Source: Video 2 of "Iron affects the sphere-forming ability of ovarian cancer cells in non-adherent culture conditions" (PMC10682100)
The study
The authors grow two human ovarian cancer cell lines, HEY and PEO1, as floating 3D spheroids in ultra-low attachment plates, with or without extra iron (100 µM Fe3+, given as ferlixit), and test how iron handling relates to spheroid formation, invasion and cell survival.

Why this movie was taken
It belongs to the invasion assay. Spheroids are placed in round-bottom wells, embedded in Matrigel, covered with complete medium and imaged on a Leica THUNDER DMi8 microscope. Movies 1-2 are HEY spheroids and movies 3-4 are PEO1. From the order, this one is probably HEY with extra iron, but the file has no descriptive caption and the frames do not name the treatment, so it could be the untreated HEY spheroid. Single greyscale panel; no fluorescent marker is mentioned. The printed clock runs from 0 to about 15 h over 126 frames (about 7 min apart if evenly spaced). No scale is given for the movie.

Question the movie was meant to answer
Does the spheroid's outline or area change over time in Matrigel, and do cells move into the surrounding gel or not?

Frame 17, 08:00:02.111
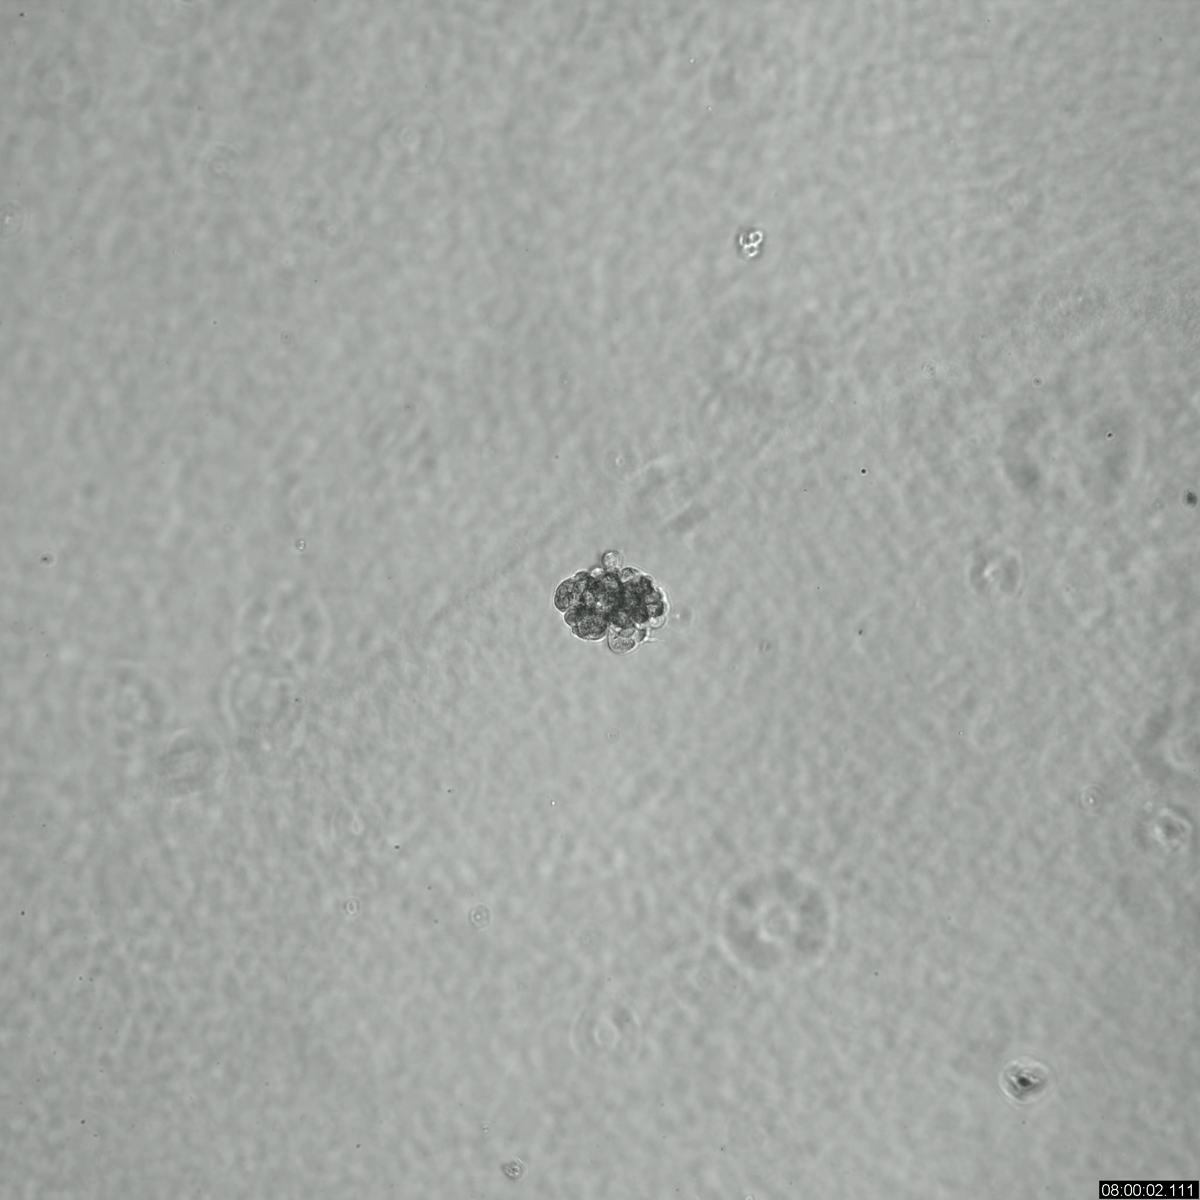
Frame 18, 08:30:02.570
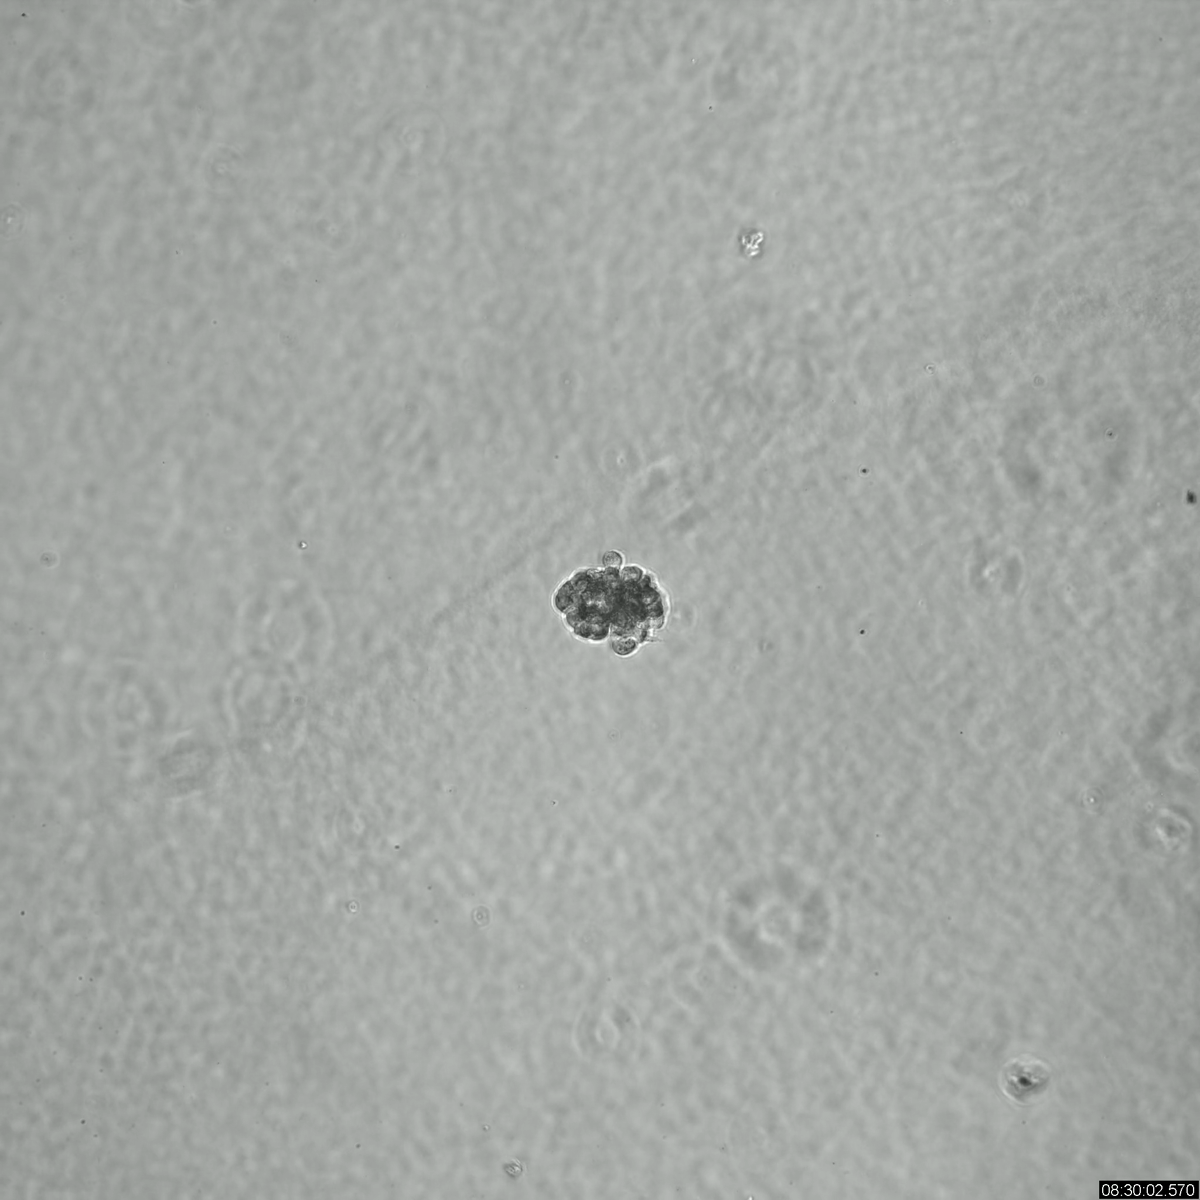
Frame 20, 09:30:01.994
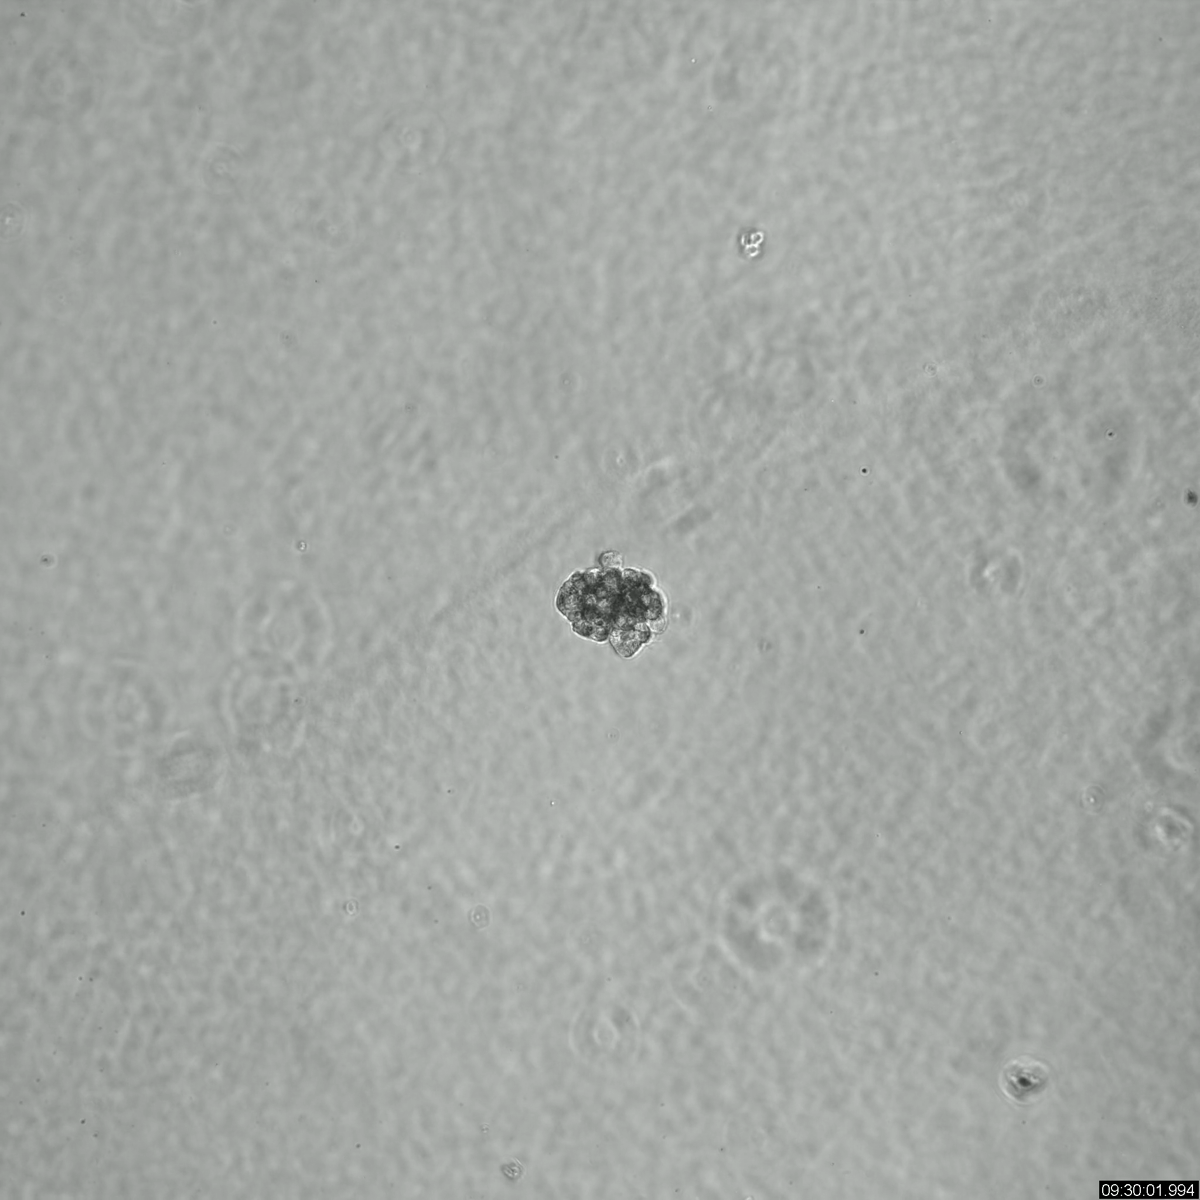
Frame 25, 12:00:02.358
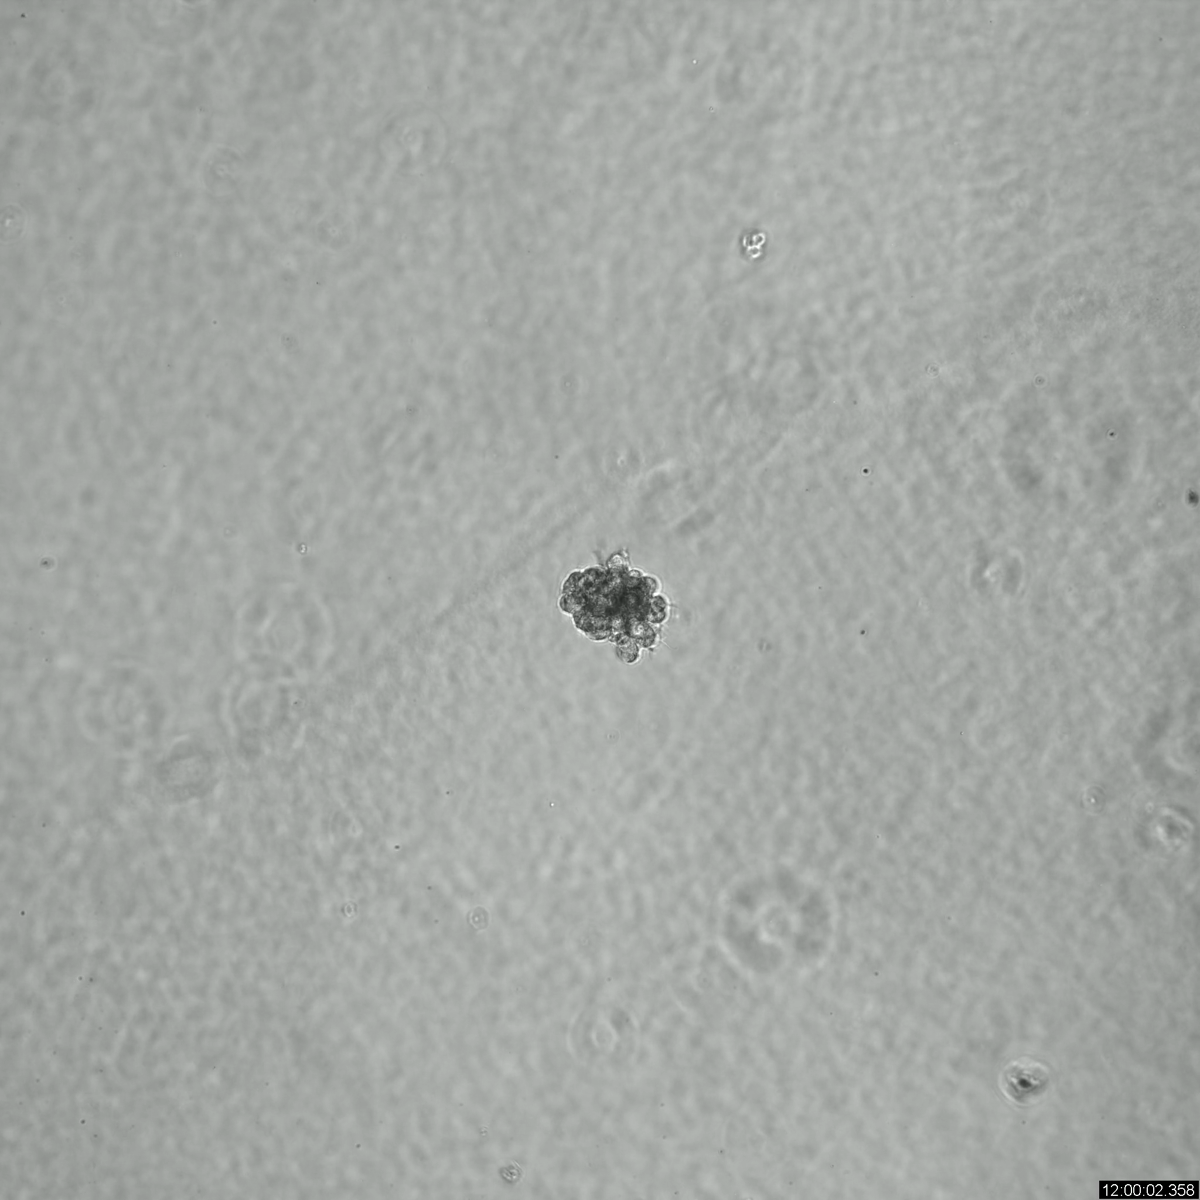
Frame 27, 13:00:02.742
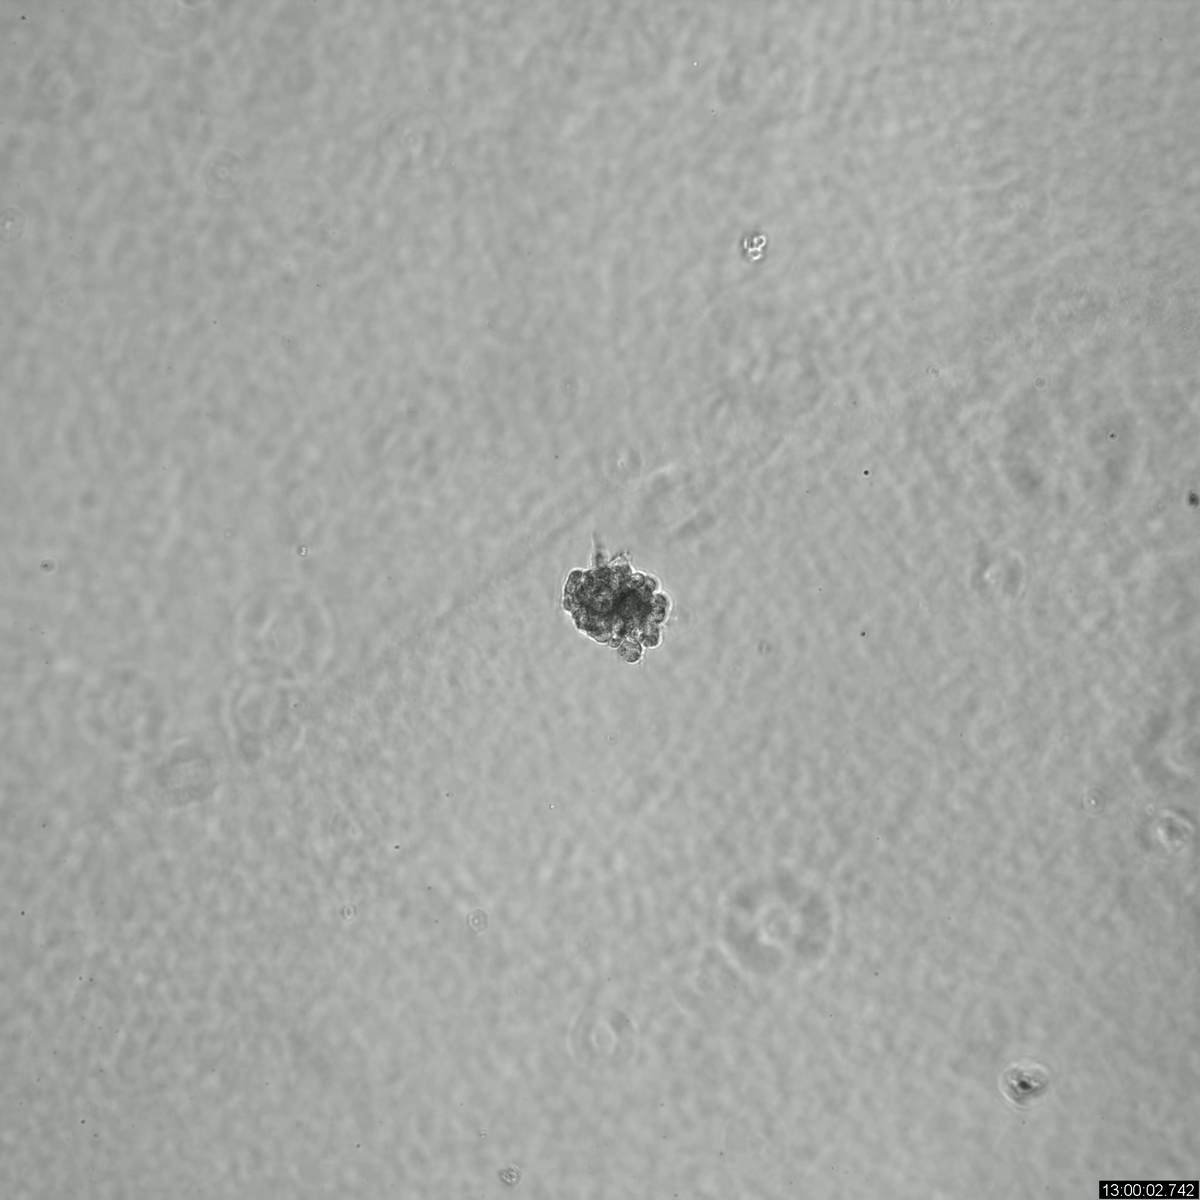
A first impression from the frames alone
Invasion sites are reused for tens of hours although individual processes and cell bodies withdraw. Seen: the first-probe side sends out a process at 0.5-3.5 h, another at 12-13 h, a branched column at 25-30 h, a long strand with a body at about 33-41 h, and fine bristles after 58 h. The old-lobe side and the Y sector also fire repeatedly, while other parts of the rim stay smooth for long periods. Inference: each failed attempt may leave a local memory, such as a softened or aligned gel track, leftover adhesive fibres, or resident cells with a stable leader identity. The notes describe the cycles but not the preference for particular sectors.

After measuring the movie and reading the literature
Withdrawn invasion arms often regrow within hours
In one iron-treated clump of ovarian cancer cells in gel, 5 or 6 of 14 withdrawn arms were followed by a new arm at nearly the same place within 4 hours, usually before the old one had fully gone, but lasting memory of invasion sites over longer times was not shown.

A lasting memory of invasion sites is not shown, and it could not be: gel and cells are unlabelled, and this is one spheroid. What remains is modest. At two of three thresholds, 6 of 14 and 5 of 14 withdrawn processes were followed within 4 h by a new one within 15 degrees, against 1.6 and 1.3 by chance; at the strictest threshold it was 3 of 16 against 1.6, p=0.19.

The spheroid is very probably the iron-treated HEY one, since Figure 2D shows the same oblong clump and diagonal line. Over 62.5 h it sends out many processes and takes most back. I measured process length by rim angle and time. The top, left and lower sectors do act repeatedly, but 82% of the rim fires at some time, so broad sectors will be revisited anyway. The best example also breaks up on close viewing: at 12.5 h the second top process comes from a different cell about 20 px away.

Beyond 4 h the evidence is mostly at chance: nearest-site distances at all thresholds, and follow-up counts at two of three. Three results go the other way. The third count is 8 of 16 against 4.9, p=0.048. Pixels near the body are refilled above chance even after 15 h (0.093 against 0.037), although lasting rim cells and body shape inflate that measure. Farther out the ratio stays near 1.5-1.8 without significance. The shuffle test would miss re-use in half of events 18-41% of the time, so a partial long-term bias stays open.

The short-term regrowth looks like unfinished withdrawal. In most follow-up pairs some projection remained in the sector throughout. Where a stretch of rim was truly quiet for 2 h, earlier firing did not raise the chance of firing again (6.6% against 6.4%). At the left site a stub remains before regrowth within 5 degrees; at the lower right a cell rounds up, a faint thread is visible, and the process returns near its old line. That the same cell acts is inferred. Threshold flicker may add to these counts.

The untreated HEY spheroid does not clearly repeat it: 15 of 39 against 11.5, p=0.13. PEO1 spheroids do not invade, so they cannot test it.

The source paper measures area only. Cycling protrusions settling into dominant branches are published in breast cancer spheroids (PMC13768457), and lasting gel channels in single cells (PMC6175826). What is left is a small count in another cell line.

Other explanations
1. Gel memory (softened or aligned track, adhesions left behind), about 15%. For: regrowth close to the old direction at two sites; near-rim pixel excess to 15 h; one of three long-gap counts at p=0.048. Against: no raised firing after full withdrawal; long-gap distances at chance.
2. Stable leader cells for tens of hours, about 10%. For: rim cells visibly stay at the left site. Against: different cells at the top site at 1-4.5 and 12.5 h. No label.
3. Chance and fixed rim shape alone, about 15%. For: 82% coverage; Movie 1 not significant. Against: short-gap counts at 10 and 15 px.
4. Focus: activity against sharpness rho=0.42, p=0.17, 12 sectors; not excluded. Late bristles appear at five angles between 55.5 and 58 h, after rim sharpness has fallen and around brightness flicker, so they are not specific to the top site.
5. Segmentation flicker: processes crossing a threshold can look like withdrawal and re-use; it can add to every short-gap and pixel count, and the persistent residue in most pairs fits it.
6. Drift: 2 h pixel result is similar with no, debris or centroid correction (0.33, 0.35, 0.38).

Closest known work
Nearest: PMC13768457 (passages opened): MDA-MB-231 spheroids whose transient protrusions extend, retract, merge and bifurcate until a few branches dominate; peripheral-aggregate regions keep invading to 92 h. Same: exploratory cycling and regional preference. Left over here: HEY cells with iron, and a count of regrowth near withdrawn sites against shuffles.
PMC6175826 (passages opened): single cells cycle protrusions before migrating in plastic gels; matrix densification and channels persist. It shows the gel memory only conjectured here.
PMC10605924 (passages opened): long spheroid protrusions extend, retract and are followed by new ones; no site statistics in passages read.
PMC3938721 (passages opened): ovarian spheroid egress; no repeated sites in passages read.
PMC10760762, PMC6769856: listings only.

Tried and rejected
Background windows disagreed on drift, so three corrections were compared. First drift script failed. A debris ring at the right was masked before 22 h. Frame-lag correlation exceeds shifts to 12-16 h but counts persisting processes. The nearest-site distance test for gaps 0.5-4 h gave p=0.067, 0.007, 0.43 and for all gaps >=1 h p=0.16, 0.11, 0.55. Movie 1 long-gap distances: p=0.045 to 0.62. Movie 4's mask took in debris, so its kymograph is not used. Several thresholds and gaps were tried without multiple-test correction.

